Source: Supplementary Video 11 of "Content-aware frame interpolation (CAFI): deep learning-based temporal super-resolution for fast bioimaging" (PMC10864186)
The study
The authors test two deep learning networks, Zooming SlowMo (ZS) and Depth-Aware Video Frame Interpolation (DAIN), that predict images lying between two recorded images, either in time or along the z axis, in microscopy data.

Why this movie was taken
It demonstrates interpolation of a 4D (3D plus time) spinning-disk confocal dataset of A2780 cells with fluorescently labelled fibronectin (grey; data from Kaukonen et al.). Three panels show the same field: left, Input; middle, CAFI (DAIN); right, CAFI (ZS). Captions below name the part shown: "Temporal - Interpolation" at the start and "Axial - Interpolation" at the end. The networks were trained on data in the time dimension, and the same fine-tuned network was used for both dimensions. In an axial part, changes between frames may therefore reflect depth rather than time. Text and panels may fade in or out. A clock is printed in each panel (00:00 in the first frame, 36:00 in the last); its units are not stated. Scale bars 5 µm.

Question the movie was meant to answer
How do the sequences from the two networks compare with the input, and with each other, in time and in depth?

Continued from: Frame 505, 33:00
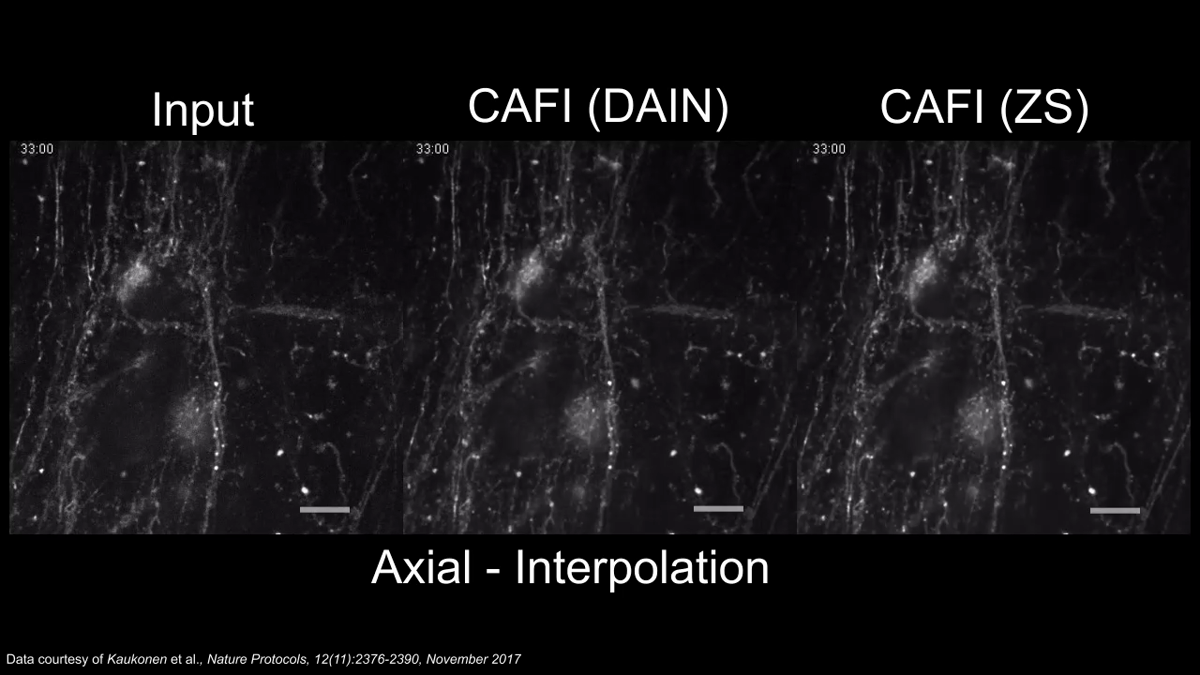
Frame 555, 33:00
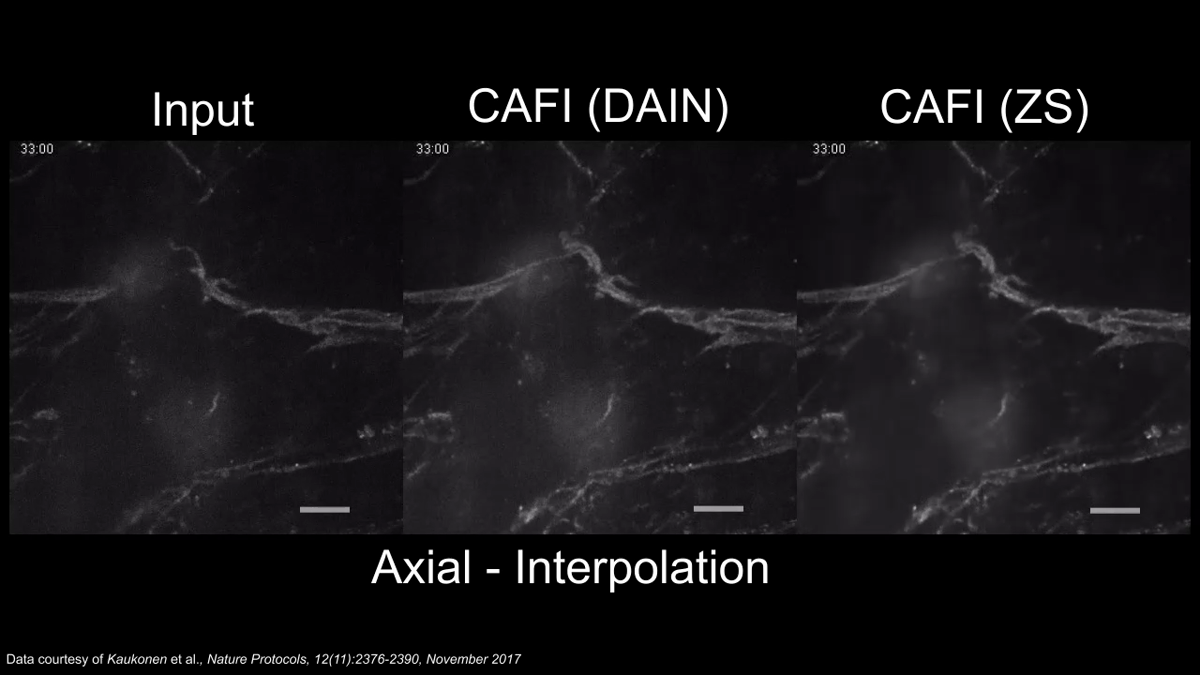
The A2780 cell stays fixed at 33:00 while the depth scan crosses to its opposite side, away from the fan, where the fibronectin changes direction. The long parallel fibrils and most puncta fade out, giving way to a few thick bundles running across their axis. The presumed cell therefore probably lies between differently oriented matrix layers, perhaps reflecting traction by the cells that built each one.

The lateral cable is one of these bundles: deeper in, it thickens and connects toward a hooked strand at the wedge's tip, while another bundle rises to the tip from the other flank. My earlier suggestion that its link to the cell was released now looks doubtful; the link probably lay outside that focal plane. The peaked bundles suggest the cell pulls or props up the fibres, though static depth images show no force.

Both networks carry the far bundle up to the tip where the input shows a gap. Passing through the earlier focal plane, the input's stack shows the picture that was printed 30:00, whereas the networks show the 33:00 one. The gap therefore probably closed between those times, as the tip advanced and met or pulled in the bundle. ZS also smooths the background grain and haze.

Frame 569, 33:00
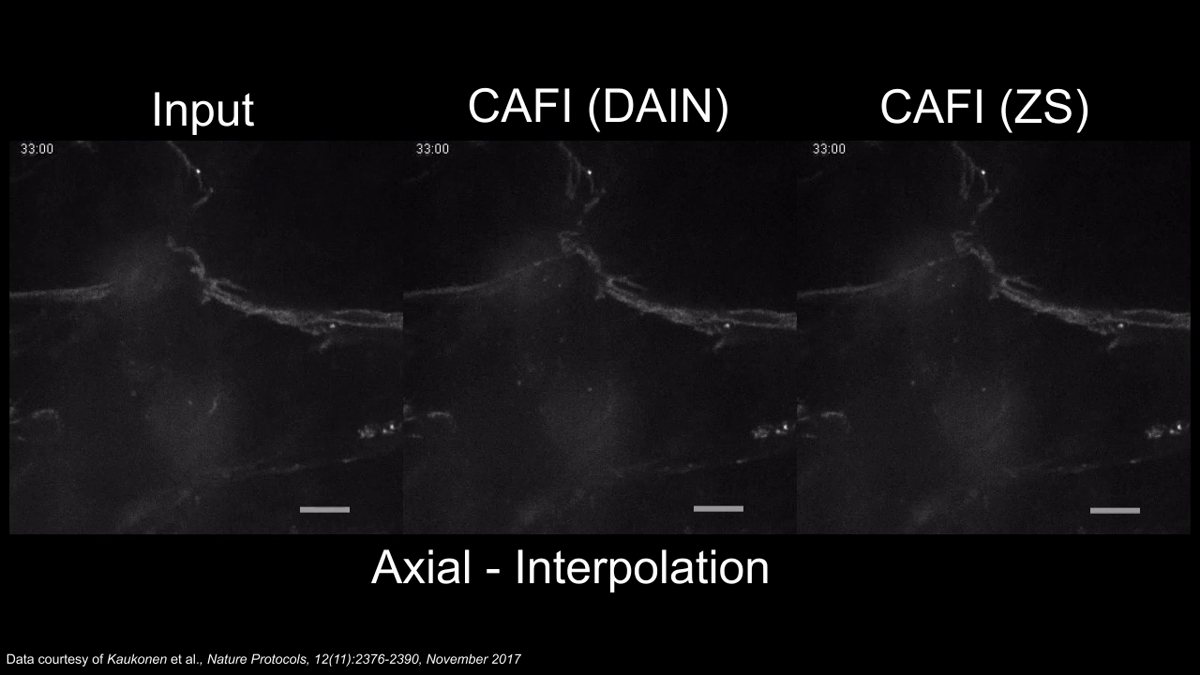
The presumed A2780 cell is still held at 33:00, and the scan is leaving the matrix layer on the far side from the fan. The rear fibronectin bundle fades to a trace, as does the short curved strand in the flank haze, but the lateral cable and hooked strand at the wedge's tip stay sharp. The cable therefore spans more depth than its neighbours, like a tall band or sheet, or descends with depth. Such a band could transmit tension to the tip, though no force is measured. The haze dims to a structureless triangle, again suggesting out-of-focus light here.

A granular cluster near the rear bundle and a punctum on the cable stand out, probably aggregated fibronectin.

Both networks alternate between grainy planes, which are recorded, and smoother ones, which are predicted; ZS becomes the smoother of the two in these dim layers. The link from the other flank to the tip appears in the grainy planes as well, so it is real fibronectin and not an invention of the networks. The input lacks it at this same depth because its stack is one recorded time earlier, which makes the link a recent change at the tip.

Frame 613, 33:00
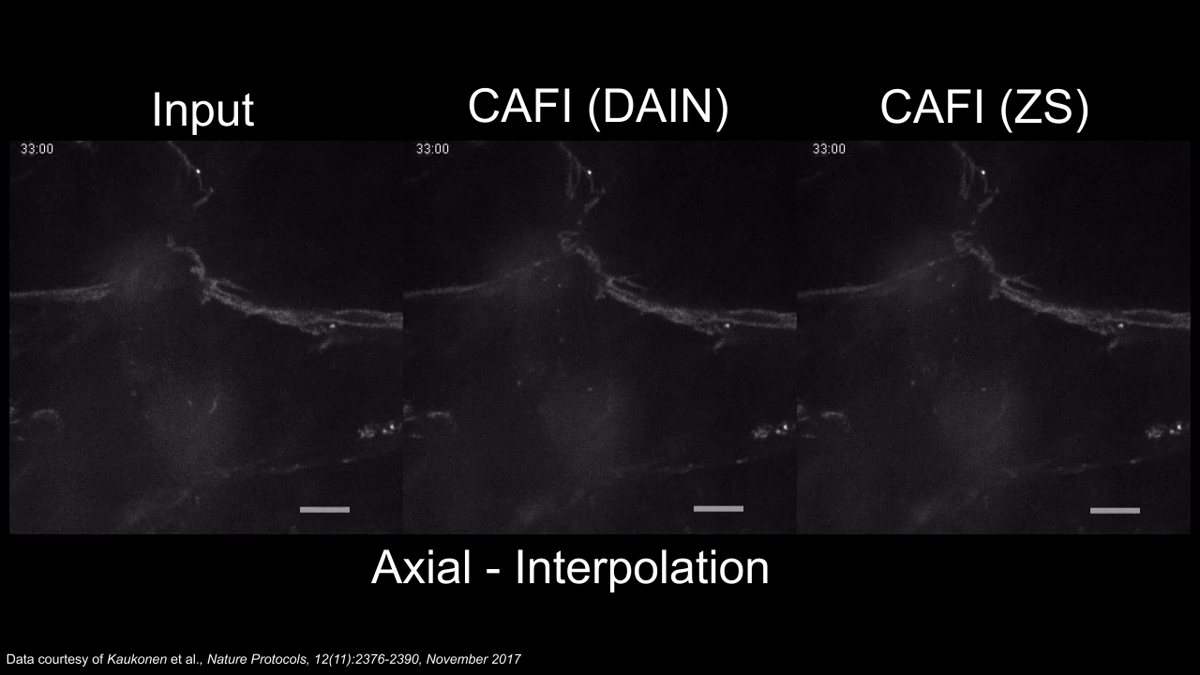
The A2780 cell has not moved at 33:00. The depth scan runs on to its turning point and returns to the same plane, so the lateral cable has not really come apart and rejoined. At the deepest plane reached, the cable opens into separate strands with a forked, looped end, so my band-or-sheet idea fits less well than a bundle of fibronectin fibrils spread through depth.

In both interpolations the hooked strand shrinks to isolated puncta before the cable fades, and the other flank's bundle disappears. The wedge's tip is therefore joined to the cable only over part of the cable's height, consistent with a localised attachment. The cable and granular cluster persist at the turn, so their full extent is unknown.

The input keeps its hook-to-cable link in this deepest plane while its cable looks frayed. Since its stack is one recorded time earlier, the deep part of the hook probably left this layer in the meantime, as if the advancing tip lifted it toward the fan side. Both networks alternate between grainy and smooth planes on the way in and on the way back, with ZS the smoother in predicted planes.

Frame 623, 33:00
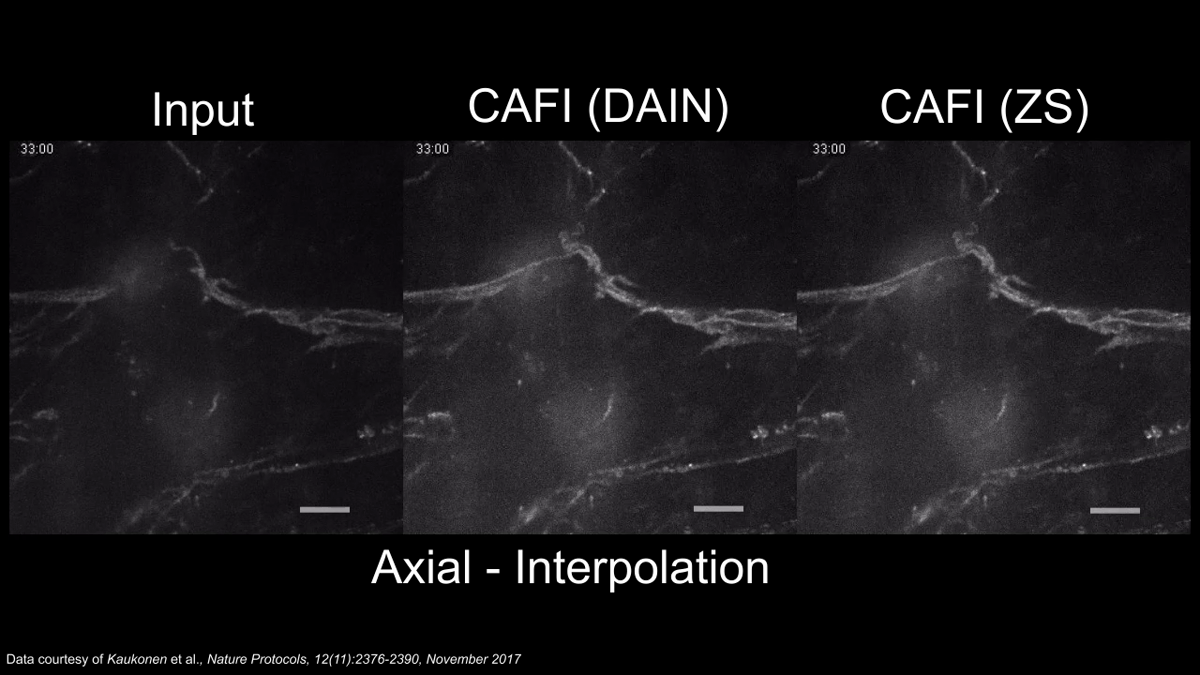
The A2780 cell remains at 33:00 while the depth scan moves back toward it, so the returning strands are fibronectin coming into focus, not new assembly. In both interpolations, the other flank's bundle thickens from a faint beaded line into a continuous strand reaching the hooked tip, making a peak where bundles from both flanks meet. That fits the cell gripping or propping up fibres there. The rear bundle returns as two strands and the curved strand sharpens within the haze, while the granular cluster dims and the cable's bright punctum disappears, placing those probable aggregates farther from the cell.

The input regains the rear and curved strands but still lacks the link to the tip. Because these landmarks suggest similar depth, depth mismatch looks less likely as the explanation for its gap, and a different time point more likely. ZS's smooth intermediate plane carries the strands at intermediate strength between its grainier neighbours, a plausible axial prediction despite lost fine texture.

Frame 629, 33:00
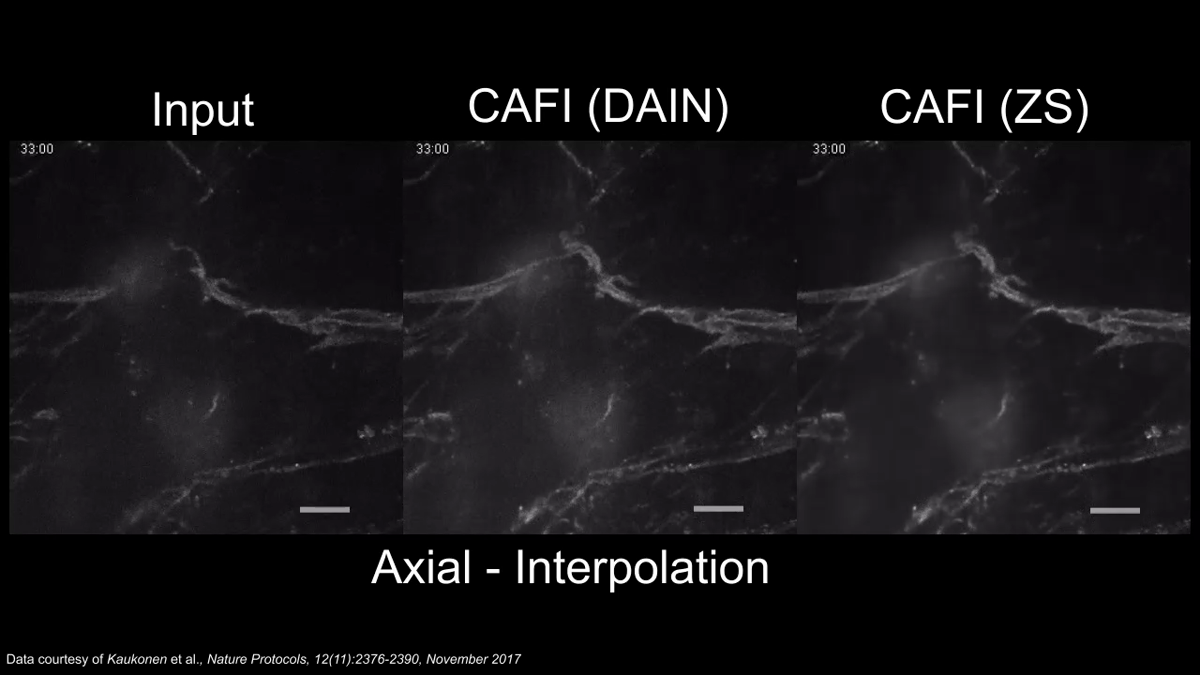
The A2780 cell and its fibronectin are still held at 33:00, and the depth scan has moved only slightly, so nothing here reports migration or remodelling. The lateral cable, the hooked strand at the wedge's tip, the other flank's bundle and the curved strand in the haze all keep their positions. The rear bundle changes most: it looks broader and more beaded, with a second strand running beside it, as expected if a neighbouring layer of fibrils is coming into focus. The background and haze dim together in both interpolations, which should not be read as fibronectin being lost.

Both networks switch to a predicted plane half a layer from the last one. They preserve the tip link and the main bundles but lose grain and soften the faint fibrils, ZS more than DAIN. The input, which has not changed slice, still lacks the tip link, because its stack shows the preceding recorded time.

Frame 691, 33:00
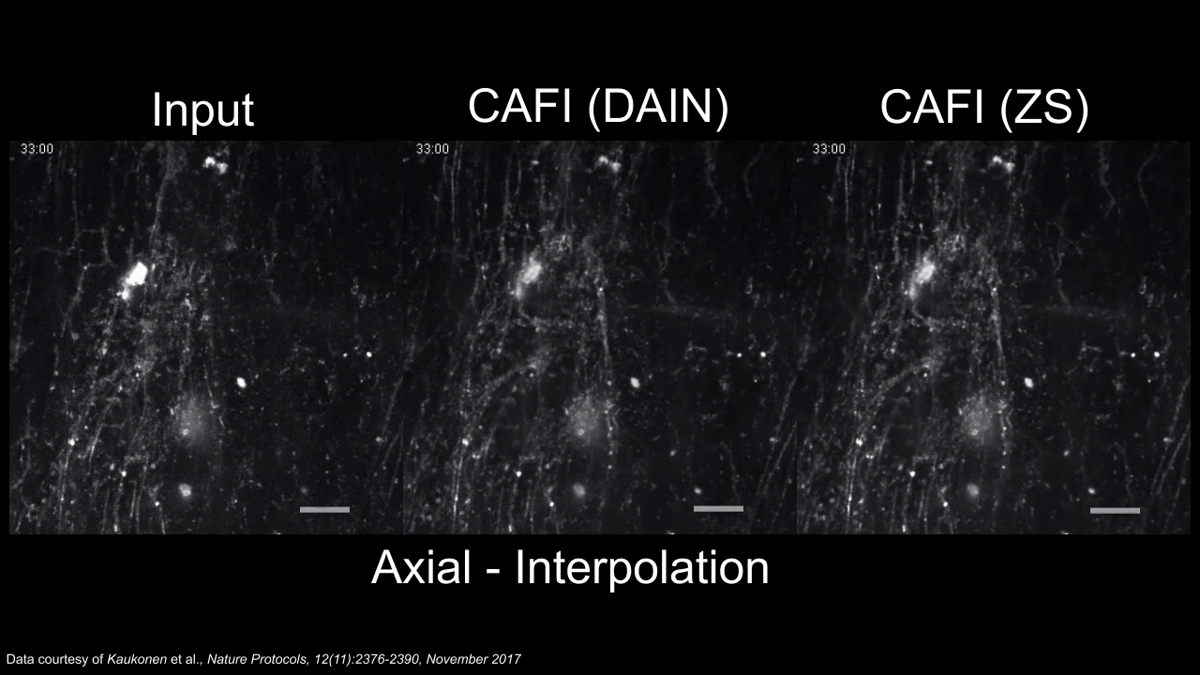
The A2780 cell is still held at 33:00 as the depth scan crosses its presumed body from the far layer back to the fan side. Fibronectin's dominant direction turns from transverse bundles to long parallel fibrils flanking a dark interior, which short fan fibrils then close over. This again fits a cell sandwiched between differently oriented matrix layers, but it is the same stack and not independent evidence.

Fresh detail comes from the lateral cable: it separates from the hooked strand, and its end curves into the flank, meeting the flanking cable nearer mid-height. It probably spreads tension over more than the tip. The haze beside the tip sharpens into the compact body, so it was mostly that body's defocused light.

At mid-height the panels share their still landmarks, but the wedge's tip lies about 2 µm further forward in both networks than in the input. That supports the different-time explanation for the missing tip link: the networks show the cell one recorded step later. The input now shows the fan while both networks still carry the arc and flanking cable, because they are at a predicted plane half a layer short of it; their blend is plausible.

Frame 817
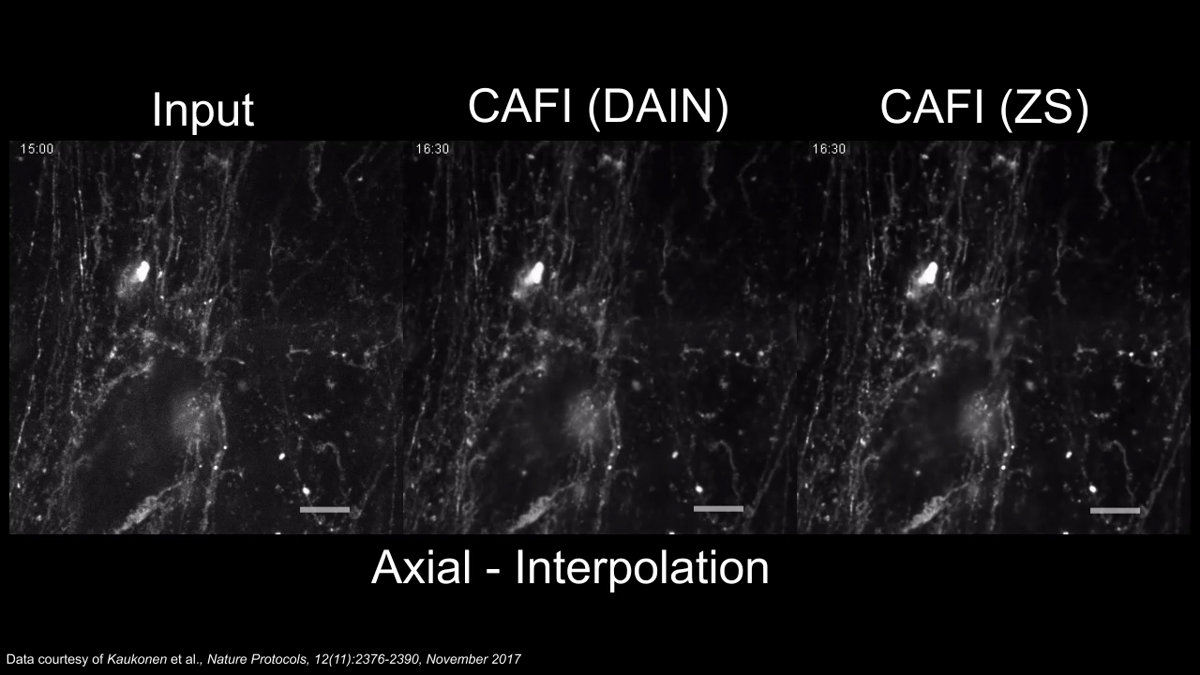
The A2780 cell is not withdrawing. After the depth scan turns beyond the fan and returns to mid-height, the clock runs backward from 33:00 despite the "Axial" caption, so this is the same advance in reverse, now seen in the arc-and-cable layer instead of the layer used at the start.

In true order, the ragged fibronectin at the 16:30 front is left behind as a thin arc by 24:00, when a small fibril-free lobe lies beyond it. The arc persists at 31:30, supporting its origin as old border. The flanking strand straightens and extends alongside the wedge, as traction would produce.

The compact body is brightest up to 24:00 and then dims and spreads in this layer, but still has a bright core in both networks at 31:30, while matrix off the flank stays sharp, arguing against focus drift. Since it is brightest in the fan layer at 33:00, the cell probably displaced it that way. The rear bundle fades here too, yet survives in the far layer, suggesting opposite displacement rather than degradation.

At 16:30 both networks predict plausible intermediates, but ZS smears the front's fibrils more than DAIN. Their layer also lies half a step nearer the fan than the input's, so small differences beside the input need not be errors.

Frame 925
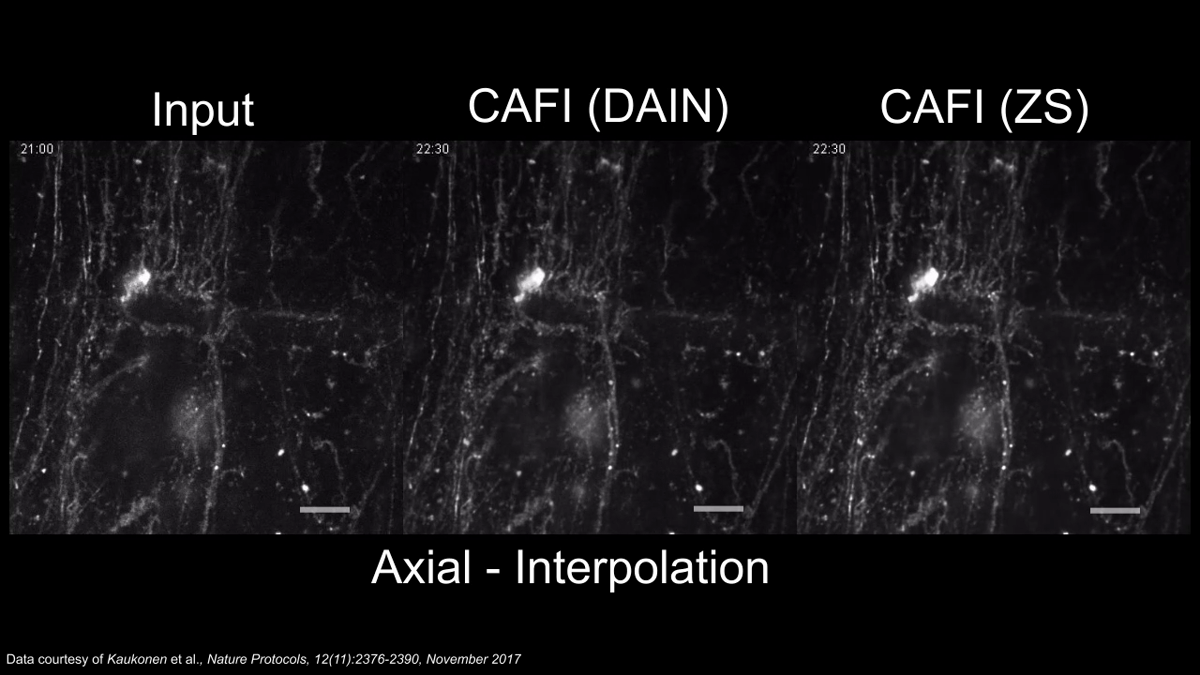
The A2780 cell's advance is replayed once more: the clock runs back to 00:00 and then forward to 21:00, so this is one event and not a second push. In true order, fibronectin is gathered at the cell's pointed border at 03:00, with thin, straight fibrils running from it toward the compact body. By 09:00 that tip has loosened into a speckled mesh, and by 15:00 most of those fibrils are gone. The largest change follows by 21:00: a fibril-free lobe opens between the arc and the compact body, and the lateral cable appears.

The flanking strand is kinked beside the haze at 03:00 and 09:00 but nearly straight by 21:00, as slack fibronectin would be when pulled taut. The compact body shifts about 1 µm toward the cell, so my suggestion that the cell simply pushed it is too narrow; pulling or tilting fits too. The haze holds its place, suggesting the rear lags behind the protrusion.

Both networks keep the lobe, strand and cable. Although the panels print 21:00 and 22:30, they carry the same recorded time here, in layers half a step apart, so their agreement tests the depth prediction more than the temporal one.

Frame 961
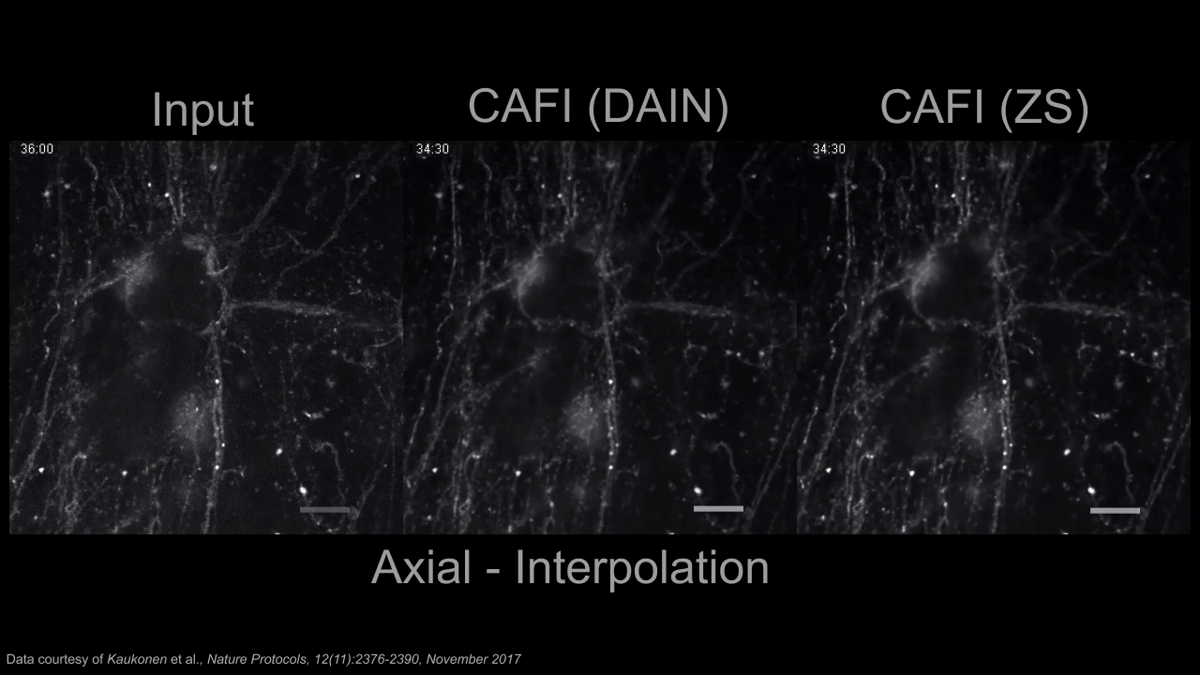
The A2780 cell's protrusion is enlarging while its rear stays put, so this looks like extension rather than movement of the whole cell. The fibril-free lobe beyond the arc grows from about 2.5 µm deep at the last frame to a rounded chamber roughly 8 µm deep at 36:00, first doming by 27:00. The haze holds its place, as do the bright beads on the flanking strand's rear part, so that fibronectin is probably anchored rather than hauled forward.

Between 30:00 and 33:00 the compact body disperses into haze, parallel fibrils thin out, and oblique strands appear on both sides of the front. The matrix around the front now resembles the layer one recorded slice nearer the transverse bundles, while matrix at the rear and off the flank still fits its own slice. The protrusion therefore probably carried or drew nearby fibrils through this plane; a general focus change would have shifted everything. The lateral cable strengthens as well. Overall dimming at the end is the video's fade-out.

At 34:30 both networks retain the rounded front, arc and cable, plausibly between 33:00 and 36:00, but the interior oblique strand they carry is almost gone from the 36:00 input, whose layer lies half a step away. At a shared 24:00 label the input's compact body is already hazier than theirs because its image has moved on before its clock, so matching clocks do not guarantee matching times.

